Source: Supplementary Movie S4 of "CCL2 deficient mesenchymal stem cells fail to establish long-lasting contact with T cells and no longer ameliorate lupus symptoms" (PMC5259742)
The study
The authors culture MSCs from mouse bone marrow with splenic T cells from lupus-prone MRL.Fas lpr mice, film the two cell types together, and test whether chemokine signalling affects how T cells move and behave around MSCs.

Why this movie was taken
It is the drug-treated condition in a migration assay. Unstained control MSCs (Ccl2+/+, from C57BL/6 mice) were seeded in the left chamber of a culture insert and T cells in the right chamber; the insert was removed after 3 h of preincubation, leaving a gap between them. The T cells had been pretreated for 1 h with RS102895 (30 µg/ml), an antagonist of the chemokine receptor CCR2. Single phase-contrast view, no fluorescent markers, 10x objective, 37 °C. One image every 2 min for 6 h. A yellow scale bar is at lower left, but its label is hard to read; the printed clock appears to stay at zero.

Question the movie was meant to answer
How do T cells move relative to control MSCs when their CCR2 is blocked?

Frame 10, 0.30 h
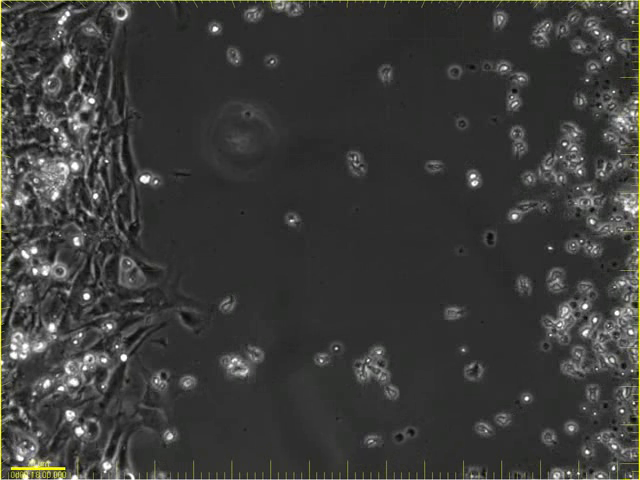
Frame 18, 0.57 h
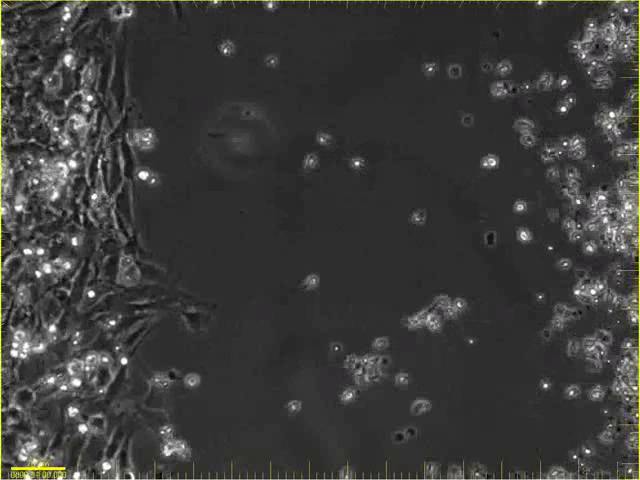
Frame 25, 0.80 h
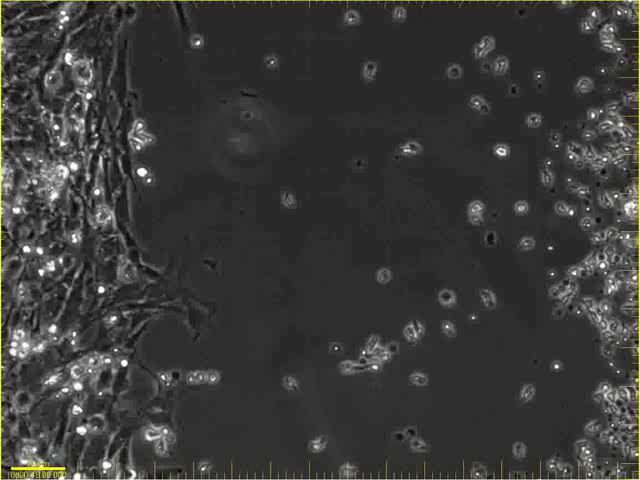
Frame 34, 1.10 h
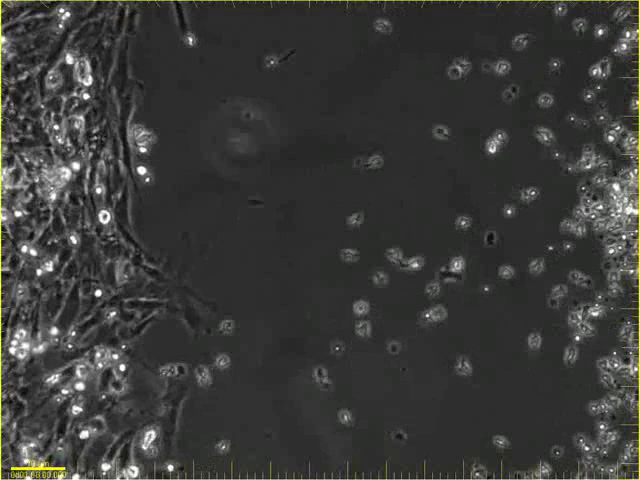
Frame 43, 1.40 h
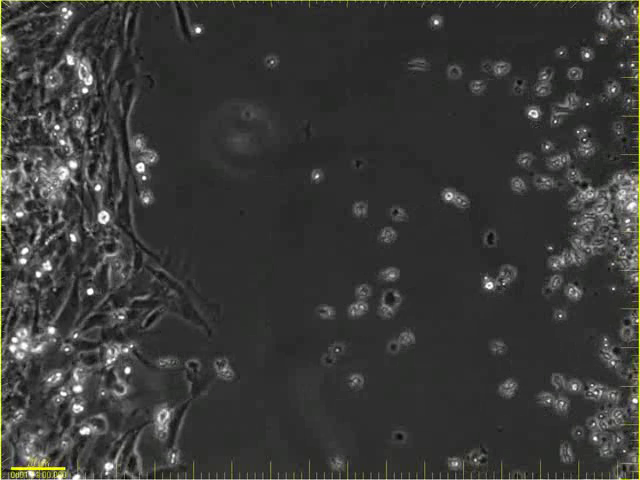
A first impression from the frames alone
Loose non-crawling bodies drift the same way: along the gap and away from the MSCs. Seen: between 0.80 and 1.20 h two thin dark rods move steadily along the gap toward its upper end and toward the T-cell side, on nearly parallel, straight paths. Several dark round bodies take the same heading more slowly at other times (0.00-0.33, 2.90-3.40, 5.10-6.00 h). Small specks elsewhere stay fixed for six hours, so this is not stage drift. Inference: unattached material is carried by slow medium flow, faster for bodies higher in the medium. This contradicts the 0.30 h note that flow is not carrying cells; the fixed dark bodies it relied on were probably stuck to the dish. It matters because the slight net T-cell drift away from the MSCs and the retreat of the T-cell edge have the same sign as this drift, and flow could also distort any chemokine gradient. T cells that turn or run toward the MSCs still show active crawling.

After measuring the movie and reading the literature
Slow liquid flow carries debris across migration assay
In this cell-migration film 25 of 28 tracked pieces of loose debris drift away from the stem cells, so the liquid was probably not still, but this flow is not shown to explain how the T cells move.

Needed but impossible with these films: inert beads, a sealed settled dish, particle height. Flow is therefore inferred from debris.

The assay asks whether T cells cross a gap toward MSCs by following a chemokine. That is cleanest if the medium is still. In S4 it seems not to be. Dark rods, dots and irregular bodies move on near-parallel paths, up along the gap and away from the MSCs. Of 28 tracks, 25 go right and 22 up. All 13 bodies away from bright cells go right and up; every exception lies near a cell. In the first two hours 12 of 14 head 36–58° at 1.8–5.9 µm/min. Four usable dish specks stay put. Hours 2–4 are mixed, so the drift is not uniform over six hours.

Companion films differ. S2 has the same up-right drift (34/38 right, 36/38 up). S6 begins upward and reverses. S3 has no left-right bias (23/22). Control S1 is weakly leftward (19/25), perhaps pushed by T cells; S5 is not testable. Differing directions argue for ordinary medium flow over repulsion by MSCs, though no MSC-free dish exists to test that.

Does it move the T cells? In S4 they drift in the same quadrant. But in frames 61–120 they keep going up while debris nearly stops; in S2 they go left while debris goes right; in S6 frames 61–120 the two are opposed. In S4 right- and up-going steps are more numerous and, in the first two hours, hardly faster, unlike passive carrying; later up steps are faster than down. The test is limited by the linker's step cut-off. A modest correlation across 16 windows is only a lead. So the first reader's observation holds, its flow inference is likely, and its suggestion that flow accounts for T-cell drift is not shown. The proposed subtraction of debris velocity is not justified.

The passages, Figs 4 and 5 and supplementary legends I read do not report flow. S3 fails to recruit without a left-right debris bias, and transwell assays agree with the paper, so its main contrast probably stands; its matched Ccl2+/+ control has no movie to check. That flow disturbs gradients is known, and a sealed chamber was designed against it.

Verdict: a real flow artefact in this film and clearly in one companion, a caution for reading small net drifts, of a kind already understood.

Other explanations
Stage or field drift: <3%; usable specks stay fixed.
Debris pushed by T cells: <5% for bodies away from cells in S4 (13/13) and S2 (24/25 right); plausible for the S4 exceptions, all within 15 px of cells, and for S1 and S5.
Self-propelled bodies: ~4%; bodies of different shapes share headings. Two curved filaments in S3 behave differently and were not identified.
MSC-derived repulsion or pumping: ~3%; much of the motion runs along the gap and direction varies between dishes. Untested directly, since no MSC-free dish was filmed.
Flow-biased T-cell crawling: ~15%. Over 16 movie-time windows T-cell and debris means correlate (x r=0.66, p=0.006 but Spearman p=0.07; up r=0.54, p=0.03). Windows within a movie are not independent and some debris means rest on 3–5 tracks. S2 in x and S6 frames 61–120 contradict it.
Flow produces the paper's main contrast: ~10%. Against: S3 does not recruit yet has no left-right debris bias (23R/22L); transwell data agree with the paper. For: S2 and S4 (no recruitment) drift away from MSCs and control S1 weakly towards (19/25 left, far from cells only 10/15), possibly pushed by left-moving T cells. The matched untreated Ccl2+/+ control has no movie, so this was not tested for S4's own control.

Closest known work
Nearest opened: PMC3118187, the µ-Slide Chemotaxis paper. Same: says temperature-driven bubble changes cause flow that disturbs diffusive gradients, and plugs the chamber against evaporation flow. Differs: a sealed chamber instead of an open culture-insert dish, and in the passages read no debris tracks beside T cells.
PMC6527389 (opened): T cells crawl downstream on VCAM-1 and upstream on ICAM-1 at 100 per s shear. Same: flow can bias T-cell direction. Differs: imposed, measured flow on defined ligands.
PMC7231302 (abstract only): Jurkat chemotaxis in flow-free gradient chambers. PMC10651737 (abstract only): upstream migration review.
Left as new: only the measurement that these particular films contain such drift, with direction differing between dishes.

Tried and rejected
Spatio-temporal correlation of debris: dominated by static features, its peaks disagreed between windows, not used. First debris tracker gave 13 S4 tracks, 11 right, 13 up, superseded. A check returned no output; split into checks. First speck test failed and was replaced by template matching. First T-cell tracker could include debris; replaced by a brightness filter. Linker run backward gives a similar S4 drift (0.67, 1.29 vs 0.57, 1.51 µm/min). T-cell edge: coverage at x 560–600 fell from 50.7% to 17.0%, which dispersal would also give; not attributed to flow. A per-track mean gives an S4 rightward T-cell drift after frame 60 of 0.40 µm/min with CI -0.09 to 0.86, not distinct from zero.

